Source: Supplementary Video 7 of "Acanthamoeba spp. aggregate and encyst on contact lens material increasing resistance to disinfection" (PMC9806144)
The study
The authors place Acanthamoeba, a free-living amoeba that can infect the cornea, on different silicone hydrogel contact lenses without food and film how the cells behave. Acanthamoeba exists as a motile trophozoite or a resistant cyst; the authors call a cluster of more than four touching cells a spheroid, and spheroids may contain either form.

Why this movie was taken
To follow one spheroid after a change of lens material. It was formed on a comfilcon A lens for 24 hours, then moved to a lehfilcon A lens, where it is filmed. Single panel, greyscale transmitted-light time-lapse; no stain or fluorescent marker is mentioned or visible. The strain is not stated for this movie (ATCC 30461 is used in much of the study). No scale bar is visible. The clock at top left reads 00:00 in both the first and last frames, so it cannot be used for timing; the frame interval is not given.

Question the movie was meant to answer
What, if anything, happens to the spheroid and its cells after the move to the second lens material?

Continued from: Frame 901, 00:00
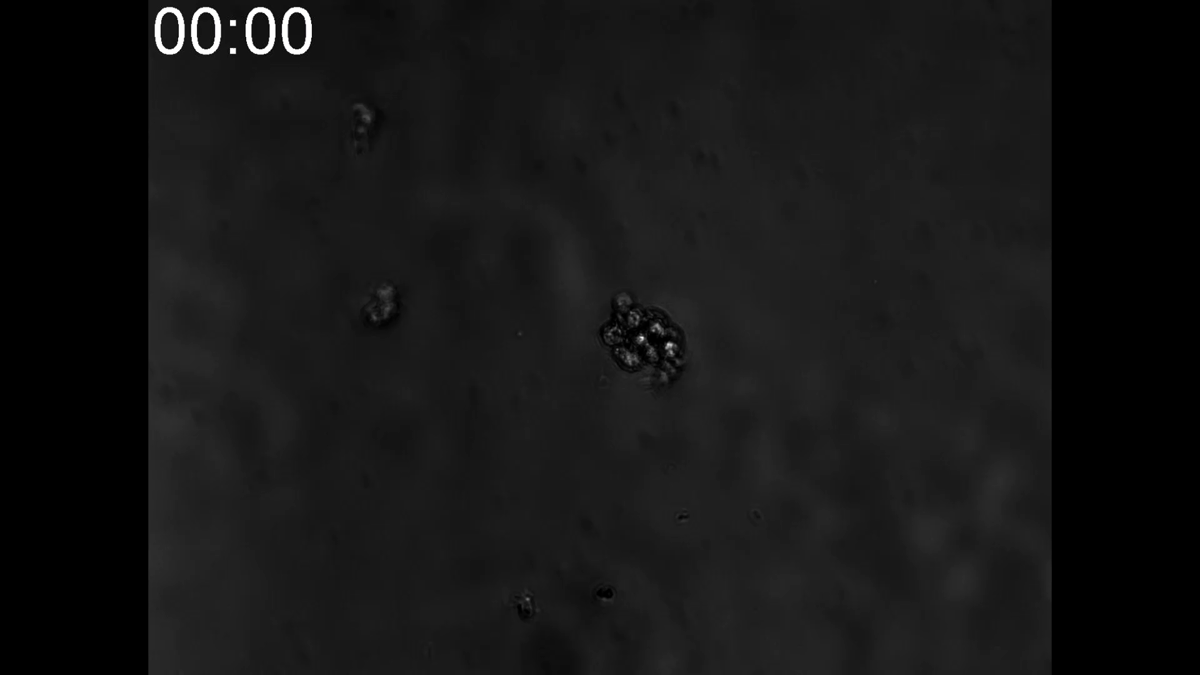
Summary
A spheroid holds together while adhesion between its cells outweighs the pull of crawling trophozoites, which in this genus is driven by actin. The clock runs through two cycles, labelled first and second here. At the start, a dense cluster bristles with acanthopodia. Its rim cells peel away first, from 01:00, and by 09:00 (first cycle) trophozoites are leaving on all sides. Exit slows, probably because buried cells have more neighbours, then resumes as a fragment breaks off by 16:00 and another flank unravels between 22:30 and 33:00, halving the core's footprint. By 41:30 most cells are scattered singles and pairs around a compact knot. Two more trophozoites leave by about 45:00 and 50:30.

Through the second cycle the remnant persists as a rosette of mostly smooth bodies, under a fifth of the opening footprint. One flank trophozoite repeatedly stretches, swings along the edge and retracts without clearly leaving, and a second member briefly turns ragged and smooth again. Free cells keep crawling and many exit the field. Their meetings build no new spheroid, and no double cyst wall is resolved.

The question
After the move to lehfilcon A, most of the spheroid disperses as motile trophozoites, but a small cluster remains. The movie shows this outcome clearly: compare the opening frame with 41:30 (first cycle), then 17:30, 32:00 and the final 00:00, where the remnant persists. It still appears to contain more than four touching bodies, so it would meet the authors' definition of a spheroid. The authors' caption puts deaggregation at about 4 hours, twice what the clock counts if read as minutes and seconds.

As to cause, the answer is partial. In the companion movies of ATCC 30010 and ATCC 30461, cells left on comfilcon A gather into clusters that are still there at 72 hours, while cells on lehfilcon A stay scattered. If this strain behaves alike, time alone is an unlikely cause and the surface a likely one. Yet clusters on fanfilcon A in the ATCC 30461 movie have spread out by 72 hours without any transfer. A spheroid moved to fresh comfilcon A is still needed to rule out handling. The remaining cells' form is unresolved.

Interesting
Rounding is reversible. Two free cells became compact, then crawled again (first cycle, by 44:00; second, by 31:30). Inside the cluster, a small body rounded by 34:30 and later crawled out (first cycle), and a unit beside the attached sphere was ragged from 24:00 and smooth by 31:30 (second). They probably paused with high cortical tension, so roundness alone may overcount cysts. In a study of starved cultures, most genotypes showed little encystment even at 72 hours (PMC12626805). I am fairly confident of the recovery, less so of the mechanism. Calcofluor white, which stains cyst-wall cellulose, alongside live actin imaging would test this.

One attached trophozoite protrudes and retracts through most of the second cycle. Adhesion at its rear may nearly balance its traction. I am confident of the repeated stretching, moderately confident it is one cell, and unsure of the cause. Cell labelling, traction-force imaging and adding free mannose, which weakens adhesion through a known Acanthamoeba mannose-binding protein (PMC5417443), could separate the possibilities.

Scattered trophozoites meet and part without rebuilding a cluster. The surface may disfavour aggregation, as the companion movies suggest, or density may be too low as cells leave the field. The observation is fairly secure; the explanation is open. Seeding dispersed cells at matched densities on both lenses would test it.

